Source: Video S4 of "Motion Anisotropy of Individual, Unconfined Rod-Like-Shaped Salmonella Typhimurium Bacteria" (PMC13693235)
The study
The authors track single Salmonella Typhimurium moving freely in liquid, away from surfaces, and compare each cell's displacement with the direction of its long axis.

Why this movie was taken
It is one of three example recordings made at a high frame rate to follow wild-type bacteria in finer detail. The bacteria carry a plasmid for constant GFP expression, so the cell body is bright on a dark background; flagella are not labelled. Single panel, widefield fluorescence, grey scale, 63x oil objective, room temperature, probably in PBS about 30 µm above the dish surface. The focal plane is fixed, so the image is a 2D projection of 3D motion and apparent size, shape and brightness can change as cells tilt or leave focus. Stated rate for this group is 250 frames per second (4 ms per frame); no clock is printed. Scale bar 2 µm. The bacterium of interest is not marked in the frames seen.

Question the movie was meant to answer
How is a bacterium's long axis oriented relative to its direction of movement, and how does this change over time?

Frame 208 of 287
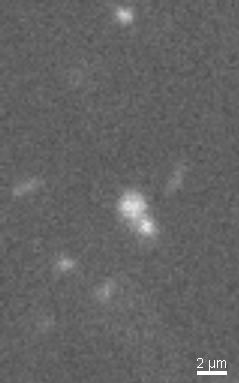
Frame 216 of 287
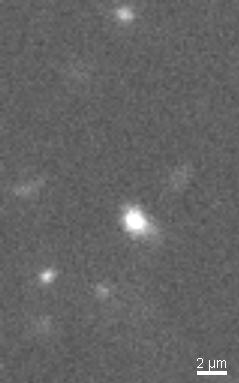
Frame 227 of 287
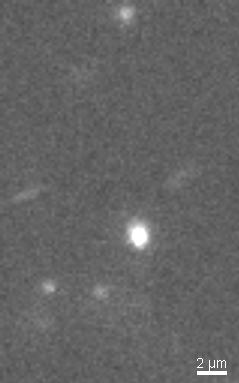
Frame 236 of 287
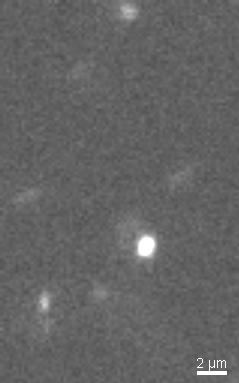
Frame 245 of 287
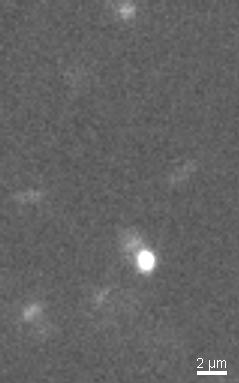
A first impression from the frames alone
Passed cell appears pushed aside and out of focus, then drawn forward before being left behind. Before the overlap the bright cell lies ahead and to one side of the swimmer. At frame 236 a faint broad disc appears on the other side, about 1 µm across the swimmer's course. By 245-246 that disc has moved about 1 µm forward along the course, tightening as it goes, then stops while the swimmer leaves (254-262). If it is the same cell, it was moved sideways and in depth, then briefly carried in the wake. That two-stage order is what a close pass by a body with a trailing bundle might produce: body first, then flagella or the flow behind. The bright cell had already blurred by frames 197-208, as the swimmer closed in but before full overlap. Cell identity is inferred, because glare hides frames of about 216-235.

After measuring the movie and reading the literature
Passing swimmer appears to displace a drifting bacterium
In one clearly resolved encounter, a drifting Salmonella passed at close range by a fast swimmer ended up about 1.5 micrometres away, across the swimmer's path, within about a tenth of a second and blurred on the way, while its apparent forward drag afterwards was mostly a viewing effect.

What is missing comes first: flagella are unlabelled, depth is uncalibrated and frames 222-226 are saturated, so contact cannot be told from flow. The firm claim rests on 1 of 4 passes measured.

In that pass a drifting Salmonella is overtaken at close range by a brighter, fast one, and it does not stay where it was. Identity came first, because the swimmer saturates the image during overlap. The passed cell's integrated light is similar before and after (about 29,000-34,000 and 25,000-30,000 units, against 70,000 for the swimmer), though both fall late in the movie. No third cell appears. A two-source fit follows it from (145,227) at frame 213 to (132,237) by frame 228; a cell left in place fits worse from frame 228 on. One cell is the strong reading.

The displacement is large. In about 0.12 s the cell moves 1.5 µm and crosses the swimmer's course. Over similar times beforehand it moved 0.37 µm rms and never more than 0.70 µm; afterwards it moved somewhat more, 0.62 µm in 30 frames. Bystanders moved 0.3-0.8 µm in 45 frames, in different directions. Its image broadens and tightens again, most simply by leaving focus and returning; tilt may contribute.

The second half of the first reader's account does not hold. The disc seems drawn about 1 µm forward between frames 236 and 246, but a simulated stationary disc that shrinks while the swimmer's mask moves off shows nearly the same motion. What is left is 0.35-0.5 µm, little above Brownian motion. Most of the shift happened under the glare. 'Pushed aside' also needs care: the cell ended on the opposite side of the course.

Repetition is weak. A second pass in this movie and one in si_007 show about 1.7 µm each, but the first starts from a clipped measurement and the second cell wandered a further 1.5 µm after the swimmer left. A pass in si_006 is within reach of Brownian motion. The 43-fps movies show no close pass in sampled frames.

The best explanation is a near-field kick by body, bundle or nearby flow: inferred, for this event only. The paper treats single cells, and Figure S16 plots only the swimmers. The nearest paper opened, PMC11509676, already shows swimming bacteria kicking passive particles at short range. What remains is a time-resolved example in open liquid with a bacterium as the kicked body, and a caution that tracked 'passive' cells may be kicked by neighbours.

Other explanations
1. Two different cells: about 0.05. For: a few glare frames. Against: similar light, no third source after separation, continuous fit.
2. Brownian motion: about 0.05. For: neighbours move 0.3-0.8 µm in 45 frames. Against: 1.5 µm in about 30 frames exceeds every earlier 35-frame step (max 0.70 µm).
3. The cell's own burst of swimming, coincidentally: about 0.1. For: wild-type cells, and slightly more motion afterwards (0.62 µm in 30 frames). Against: onset at overlap; drifting for the 180 frames before.
4. Optical overlap with no displacement: under 0.02 for the net shift, since frames 250-262 show the cell separate at its new place; about 0.7 for the later 'forward draw', which a stationary shrinking disc largely reproduces.
5. Tilt of the rod rather than depth shift: perhaps 0.3 of the blur. For: projections change with tilt in this paper. Against: a broad faint disc, sigma about 10-20 px with similar light, is more than tilt alone usually gives (inference).

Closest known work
Nearest opened: PMC11509676 (passages). Serratia at an air-water interface; tracers in dilute suspensions jump mainly by near-field collision and pushing, ballistic below 0.2 s. Same: short-range swimmer-driven kick of a passive micrometre body on this time scale. Differs, and what is left as new: the kicked body is a bacterium of the same species, in open liquid, with a visible focus change; one event.
PMC4992151 (passages): Chlamydomonas entrains 1 µm particles (mean about 12.6 µm). Same: rare close encounters matter. Differs: front-flagellated alga, far longer carrying.
PMC13086583 (passages): torque dipole of E. coli turns discs without contact. Same: possible source of sideways swirl. Differs: confined, disc target.
PMC11116446, PMC10723115 (search abstracts only): theory of tracers kicked by swimmers.
Memory only, not opened: Lagarde et al. 2020 (cited in PMC11509676) and work on non-swimming bacteria among motile ones; likely closer, so novelty is not claimed.

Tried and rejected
Clipped two-Gaussian fit: good before and after, ill-constrained at 229-235 because the disc hits its width limit. Wing-subtracted residual map: suggested a 1.1 µm forward move, largely reproduced by a stationary-disc simulation, so rejected as evidence of carrying. First joint refit crashed on a missing seed at frame 222 and was rerun. si_006 pass: about 1.3 µm in 104 frames against an expected rms of about 0.9 µm and 0.66 µm for a bystander, so not counted. Small-swimmer passes in the main movie were not measured.

